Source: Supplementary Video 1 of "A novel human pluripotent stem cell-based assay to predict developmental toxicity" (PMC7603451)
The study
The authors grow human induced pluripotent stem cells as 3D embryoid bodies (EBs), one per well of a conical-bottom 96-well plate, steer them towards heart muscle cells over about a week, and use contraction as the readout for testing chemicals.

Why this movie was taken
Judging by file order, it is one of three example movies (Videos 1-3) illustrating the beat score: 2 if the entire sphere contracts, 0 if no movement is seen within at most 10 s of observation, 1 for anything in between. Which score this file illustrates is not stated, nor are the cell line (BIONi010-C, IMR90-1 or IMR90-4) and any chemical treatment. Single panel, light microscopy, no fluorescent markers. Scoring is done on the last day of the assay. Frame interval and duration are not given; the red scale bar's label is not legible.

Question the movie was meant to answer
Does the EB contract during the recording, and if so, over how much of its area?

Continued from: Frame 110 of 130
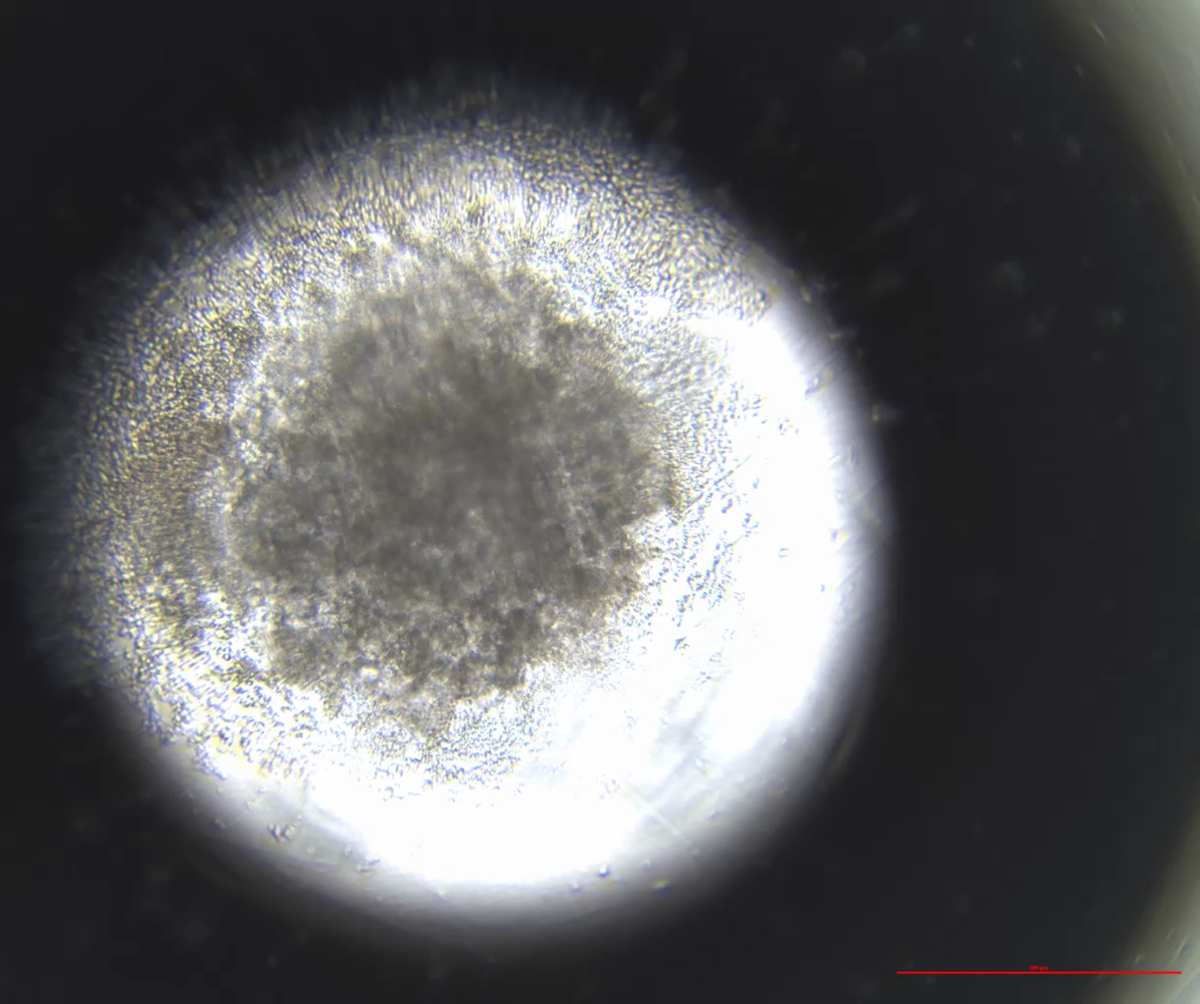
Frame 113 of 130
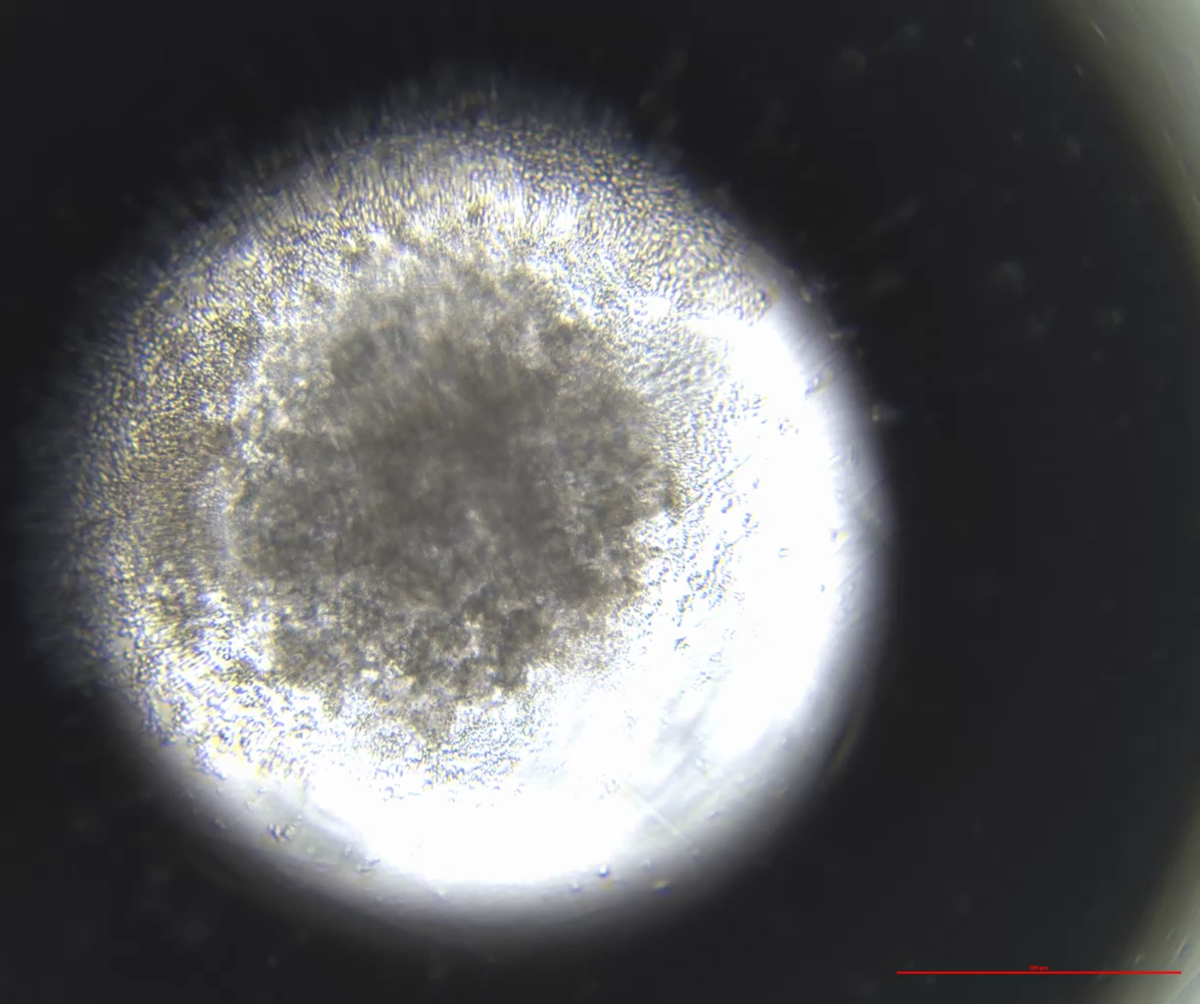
The right flank and the tissue at the top now carry the contraction, and the EB does not relax. The right flank reaches a position more than half a percent of the EB's width inward and eases partly back, while the thin upper tissue and the lobe keep shifting. About four fifths of the area moves in each step. The left margin is the slower side, and its bright cluster stays crisp even as it moves a little.

The roles of the two flanks are thus reversed from the preceding frames, when the left was active and the right still. A muscle population driven by one well-connected pacemaker should not swap sides like this. Competing groups, or excitation that dies on one side and re-enters from the other, would.

The inward movement of the right rim shows that the outline is not fixed, even though the displacement is small. The surrounding carpet again stays almost still, so this is not drift.

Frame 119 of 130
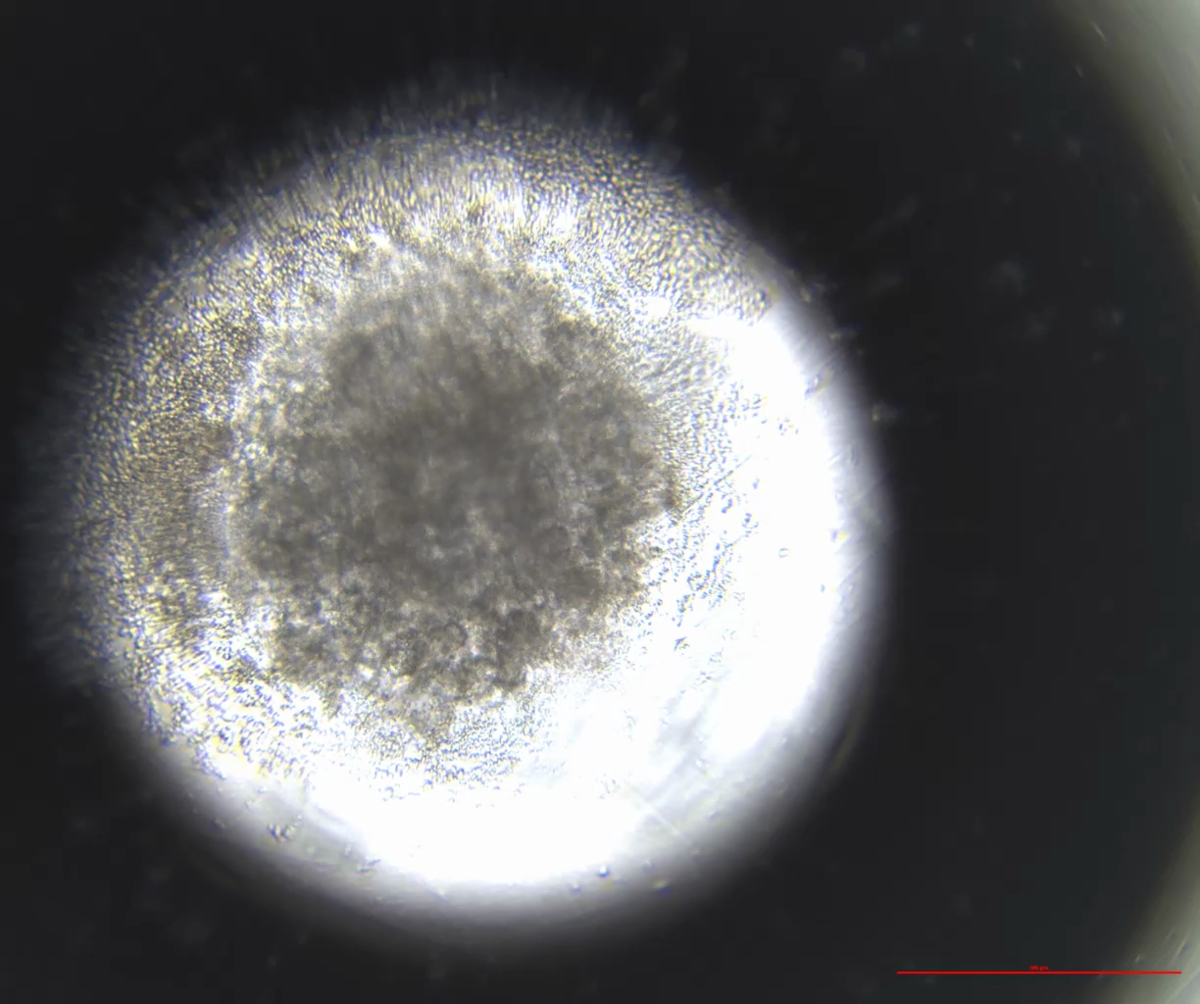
Contraction passes from the right flank to the left, with only a slight easing between. Movement dips at frame 114, but more than half of the area still shifts. The right flank is pulled inward again at frame 115, by about one percent of the EB's width, while the left margin lies outward of its resting place. At frames 117 and 118 the left and lower-left flanks speed up sharply, and by frame 119 the left margin has swung inward by more than a percent of the EB's width as the right flank returns. The left cluster dims as its flank is carried through focus.

The two flanks are thus drawn inward at different times. When the right shortens it seems to stretch or push the left, and when the left shortens the right is let go. Delayed conduction from right to left would explain it, as would two groups of cardiomyocytes alternating.

The rim clearly takes part on both sides, so weak attachment or its own muscle lets the outline move.

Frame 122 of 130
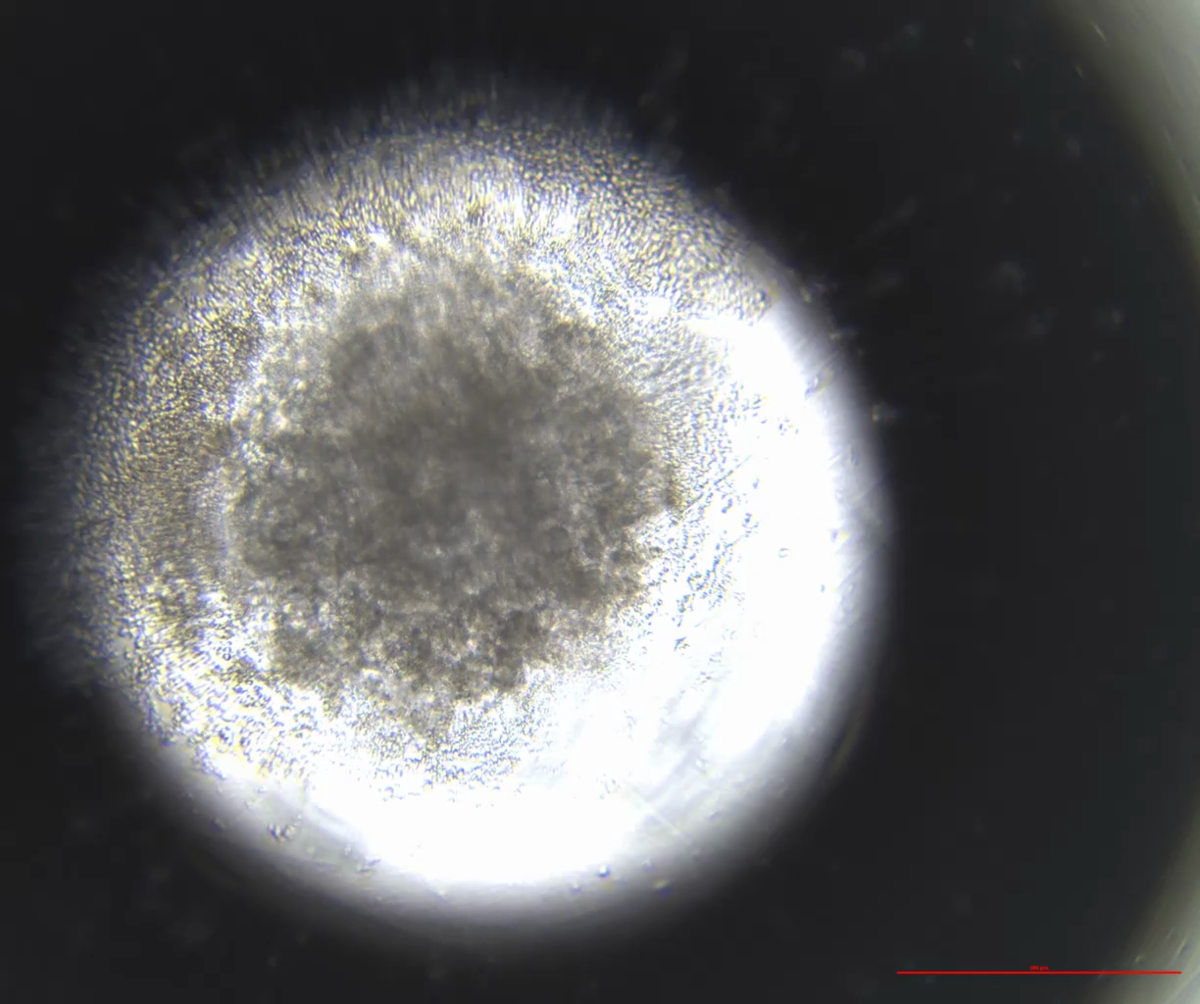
The left flank relaxes while other parts of the EB go on contracting. Its margin stays fully inward for one more frame and eases outward over the next two, and the bright cluster becomes clearer as it returns. At frame 120 the upper-left lobe and the lower cells move fastest, and at frame 121 the upper right joins in. Most of the area is still shifting at the end, though more gently.

An abrupt inward swing followed by a recovery of two or three frames fits cardiomyocytes, in which calcium release triggers shortening quickly and pumping calcium back, helped by elastic recoil, takes longer. The return to the earlier position rules out lasting rearrangement.

Recovery of one flank alongside movement elsewhere again shows that the regions are not in the same phase. The upper-left lobe stays compact although it is moving, and the carpet around the EB shows no comparable displacement.

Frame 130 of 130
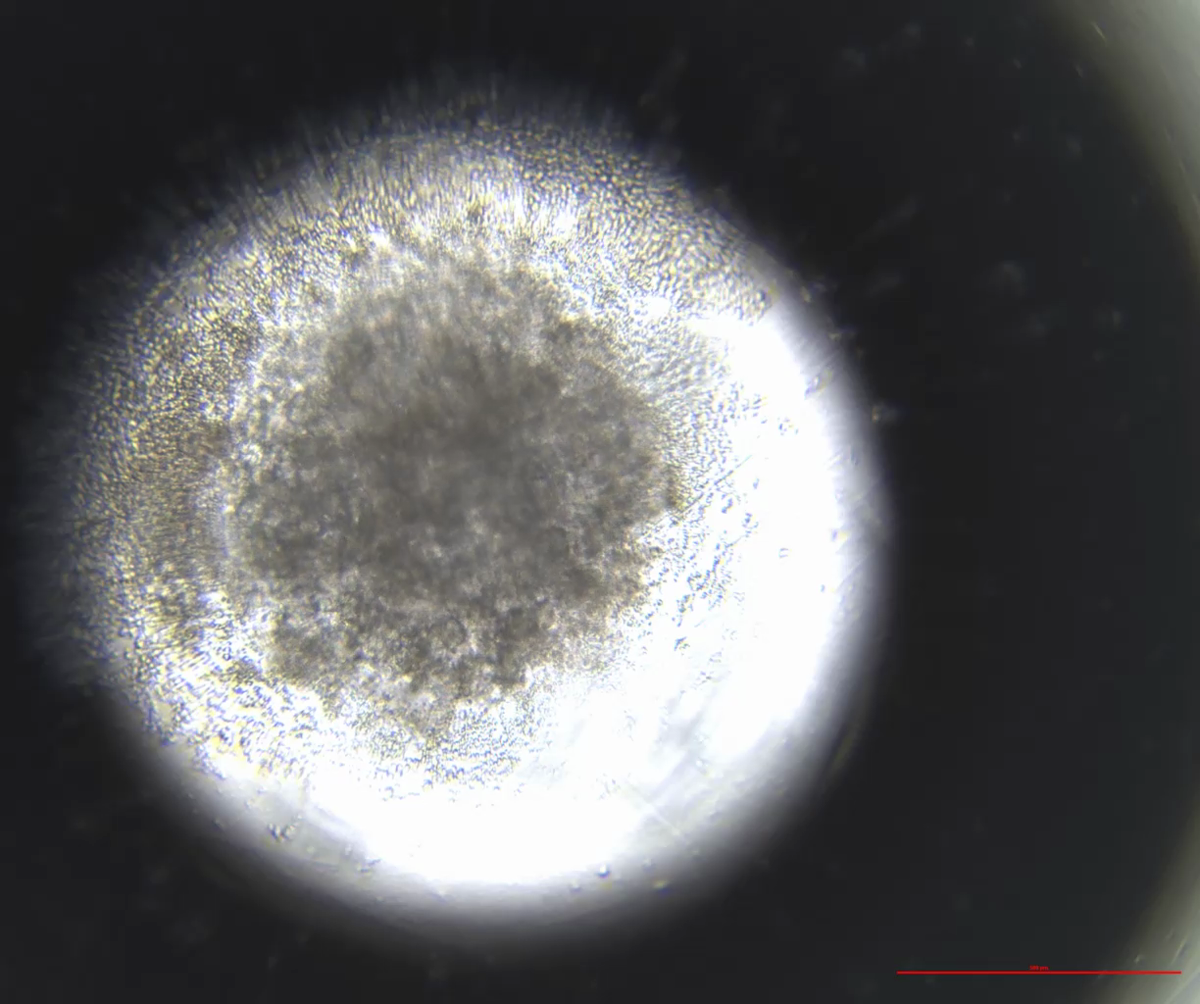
The EB's muscle keeps contracting to the end, without the stillness it showed once before. Between half and nearly nine tenths of the area moves at every step. Top, right and lower tissue lead at frame 127, the right flank at frame 128, and at frame 130 most of the face quickens, the right flank most. The left cluster remains recognisable, changing focus as it shifts.

Over the whole movie, fast, repeated and reversible displacement makes spontaneously firing cardiomyocytes by far the likeliest cause. Every region of the visible face moves, including both flanks and the rim, so muscle, or tissue close to muscle, is widespread. The timing is poorly shared: the two flanks take turns, one side can be active while the other rests, and only one stretch near frames 83 to 87 is truly still. After it, movement began on the right and crossed to the left, so some coupling exists.

The EB clearly scores above 0. It contracts over nearly all of its area, but not as one synchronous beat.

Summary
Cardiomyocytes differentiated within the embryoid body (EB) probably drive the movement. Pacemaker-like cells fire, calcium release shortens sarcomeres, and gap junctions can spread excitation; these steps are known from other cardiac tissue and are not visible here. The EB moves almost continuously and unevenly. In a typical frame step about two thirds of its area shifts, and the fastest region wanders between the flanks, the lobe, the top and the lower cells. The movement weakens around frames 18–27 and 42–45 without stopping, and dies away only once, with nearly complete stillness at frames 83–87. It restarts in the lower-right rim at frames 88–89, fills the right flank by 90–91, and peaks in the left flank, lobe and core at 94–95. From 98 to 106 the left side stays active while the right is nearly still. The top and right flank then take over at 108–116, and the left flank swings inward at 117–120. Local displacements reverse and reach about one percent of the EB's width, while the surrounding carpet barely moves, which rules out drift as the cause. The frame interval is unknown, so no rate can be given, and a count of whole-EB beats would be misleading.

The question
Largely answered. The EB does contract, so a score of 0 is excluded. The movement reaches nearly all of the visible area, including both flanks, the core and the rim, and at moments (frames 67, 95, 118) more than four fifths of the area moves within one step. It does not contract as one unit: regions are active at different times. In two other EBs filmed for the same study, almost all regions move together and lie still between beats. In one of those beats the face shrank by only about 0.4%, so a nearly fixed outline does not argue against whole-sphere contraction. A later protocol from the same group calls it a full beat if the whole EB contracts and a partial beat if the EB or smaller areas contract partially (PMC10944425). A score of 2 is plausible if movement over the whole sphere is what counts, and 1 if a joint contraction is required.

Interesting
1. The contraction looks uncoordinated, resembling fibrillation more than beating. Competing pacemaker-like groups, patchy coupling through non-cardiac cells, or wandering or circulating waves could cause it. Spontaneous circulating waves do arise in rings of human iPSC-derived cardiomyocytes (PMC7070090). Confidence that regions move out of step is high; confidence in any one cause is low. High-speed calcium or voltage imaging with known timing would separate them.

2. After the only rest, movement spreads from right to left over about six frames, which suggests a starting site in the lower-right rim and coupling across the EB. Confidence is moderate, since mechanical pulling can also travel and this restart was seen once. Imaging calcium with and without a myosin inhibitor such as blebbistatin would separate excitation from dragging.

3. Between frames 98 and 106 one side contracts while the other rests. Conduction may have failed between them, or the left group may have its own pacemaker. Confidence in the observation is fairly high. Mapping cardiac troponin T and connexin 43 in the same EB would show whether non-cardiac tissue separates the two sides.

